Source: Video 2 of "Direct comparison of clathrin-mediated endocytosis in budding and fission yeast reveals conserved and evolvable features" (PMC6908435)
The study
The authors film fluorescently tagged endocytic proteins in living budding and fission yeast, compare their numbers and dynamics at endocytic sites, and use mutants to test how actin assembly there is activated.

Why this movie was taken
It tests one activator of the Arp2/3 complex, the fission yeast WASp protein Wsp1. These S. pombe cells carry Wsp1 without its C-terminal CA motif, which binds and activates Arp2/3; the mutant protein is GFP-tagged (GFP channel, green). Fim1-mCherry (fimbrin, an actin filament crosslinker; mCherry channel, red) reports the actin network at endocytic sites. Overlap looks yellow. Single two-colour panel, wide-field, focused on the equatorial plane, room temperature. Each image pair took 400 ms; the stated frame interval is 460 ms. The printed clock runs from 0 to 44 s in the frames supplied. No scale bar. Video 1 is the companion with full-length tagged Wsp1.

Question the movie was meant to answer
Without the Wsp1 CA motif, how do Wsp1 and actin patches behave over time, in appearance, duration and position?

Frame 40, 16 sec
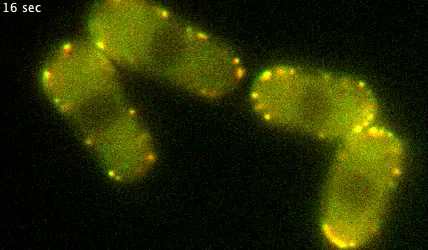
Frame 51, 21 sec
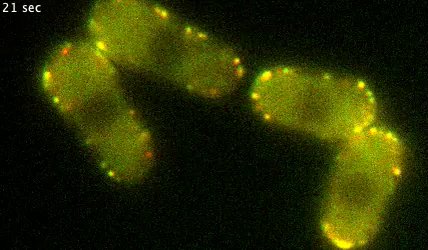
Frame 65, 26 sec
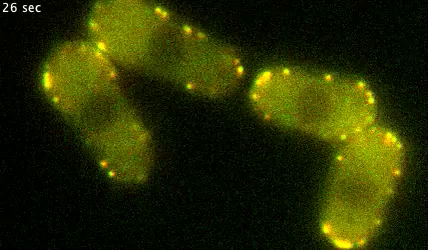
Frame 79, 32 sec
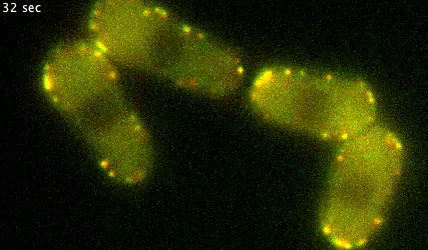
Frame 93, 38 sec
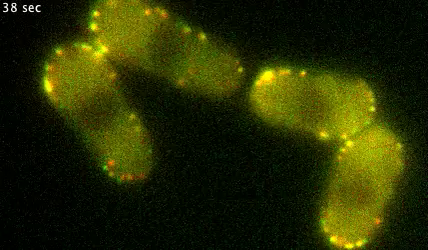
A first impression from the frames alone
New endocytic sites start one after another along the cell end, as if initiation travels along the membrane. Seen: a Wsp1 site brightens on the outer shoulder at about 13-15 s. Two more light up just beyond it by about 18-20 s, another further round at about 34-35 s, another at about 40 s, and one next to the contact by 44 s. Each lies further toward the contact than the last, and the older ones mostly dim behind. The right cell's inner flank looks similar: one site at about 22 s, then others stepping toward the contact by about 34 s. Established: in fission yeast, filament fragments severed from old patches have been proposed to act as mother filaments for new ones. Inference: dispersing patches, or a moving polarity domain, may bias where the next site starts. The effect may show more here because the mutant makes networks that stay at the membrane. With so few sites the order could be chance.

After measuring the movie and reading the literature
Ordered new endocytic sites are probably chance
Six new endocytic sites really do start in order along one end of one yeast cell, but the pace is uneven and neither this movie nor the wild-type one shows new sites favouring places next to recent ones, so a chance run is more likely than a travelling signal.

The tests that would decide this cannot be run: there is one movie of this mutant, no z-stack, no polarity reporter and no severing mutant. What follows concerns 87 GFP births at eight cell ends of that movie, plus three other movies.

In these cells Wsp1 cannot activate Arp2/3 through its CA motif, and patches stay about 27 s. The reader saw new sites light up in order round one cell end and wondered whether initiation travels.

The order is real, at 1 of 8 ends. After frame 30, six of six births on the named arc, at frames 34, 43, 48, 86, 93 and 99, run toward the neighbouring cell. Fim1 repeats the order, following Wsp1 in all six. This and the absence of stage drift make focus change unlikely, though not impossible.

A travelling signal is not supported. There is a 16 s pause between two quick runs of three. Another site in the same end, past the contact corner, starts at frame 62, out of order. Some sites reoccupy earlier positions. The right cell steps toward the contact on one flank and away on the other.

If one site promoted the next, births close in space and time should exceed shuffled ones. In this movie none of six GFP windows does, and one of six Fim1 windows is borderline (p=0.05); in wild type none of twelve does. The same test caught artificial seeding of 30% of births every time, and of 15% in two thirds of trials.

Evidence also goes the other way. The six-site run is longer than most shuffles for 16-25 s windows at 18 px reach (P about 0.01-0.045), though not for shorter times or wider reach, and those windows were chosen afterwards. GFP runs summed over all ends are nominally long in several windows; Fim1 runs are not. Random births at the real counts give such a run in 15-31% of simulated movies on contours of 80-110 px, but in 6% at 140 px. Thus chance is the likelier reading, not a proven one. Exclusion by slow sites raised these figures in simulation, but its role in the cells is untested.

The paper does not analyse birth order: Figure 8D projects this movie over time, and Figure 7 and its supplement 2 treat single sites. Seeding by severed fragments is already proposed. A directional order would be new, but it is not established here.

Verdict: true observation at one cell end, most likely a chance run; low interest.

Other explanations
1) Local seeding by severed filament fragments, about 6%. For: proposed in the literature; sites adjacent. Against: no clustering of births; Wsp1 precedes Fim1 in 6 of 6 sites, so order is set before visible actin. Fragments below detection not excluded. Needs a severing mutant: not available here.
2) Moving polarity domain or curvature wave, about 9%. For: six-site order; some patch clusters slide along the membrane. Against: 16 s pause, f62 site out of order, opposite directions relative to the contact on two flanks of one cell. Needs a Cdc42-GTP reporter: not available.
3) Focus, tilt or rotation bringing sites in sequentially, about 5%. Against: no stage drift, cell area changes only about 2%, GFP-first onsets in 6 of 6. For: middle-cell dark-nucleus centroid moves about 2 px late, edge sharpness fluctuates, and frame 80 has a one-frame sharpness spike. A z-stack is needed and missing.
4) Bleach-correction artefact: noise rises while the mean is constant, which cannot create ordered onsets in two colours; negligible.

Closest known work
Nearest: PMC9168731 (opened) says cofilin-liberated fragments from old patches are thought to diffuse to new sites and seed branching, citing Chen & Pollard 2013 (not found in my search, not opened). Same: old patches influencing new ones. Different: no ordered births along an outline in the passages read. What would be left as new is a directional order of initiation, which is not established here.
PMC7707826 (opened): Dip1 and Wsp1 set patch initiation; cites the CA deletion; no birth order in passages read.
PMC7464287 (opened): fission-yeast Cdc42 model, minute-scale tip oscillations; travelling waves only in the altered model.
PMC5762918 (opened): travelling N-WASP/F-BAR/actin waves in immune cells, about 1 um/s, stable phase shifts; different cell, continuous wave.
PMC6977972 (opened): turnover within patches; no between-site order in passages read.

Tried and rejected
Watershed outlines merged touching cells; hand-drawn outlines were used for kymographs, outline-free 2D births for statistics. Kymograph tracking merged successive events, replaced by half-maximum onsets. Handedness, because several runs looked clockwise: not significant in Video 2 (p 0.15-1.0); Video 3 GFP is significant at two windows (p<0.002, 0.018), not at the widest and not in Fim1. Fewer close births than chance: seen in Myo1 GFP of Videos 3 and 4 and in Video 1 at short range; not pursued because a detector in dense label also suppresses close births, which also makes the clustering test conservative there. Persistent-step fraction was high in Video 3 and 4 Fim1 (p 0.026, 0.004), though long chains were not in excess. Place re-use (<4 px) is at shuffle level, so re-use is not a demonstrated cause. First simulation used 12 births per end; repeated with real counts. Chain positive control: full ordering in all ends is detected (longest chain 7, 12 ends of long runs); ordering half or a quarter gives 4.5-4.6, so weak or rare order would be missed.

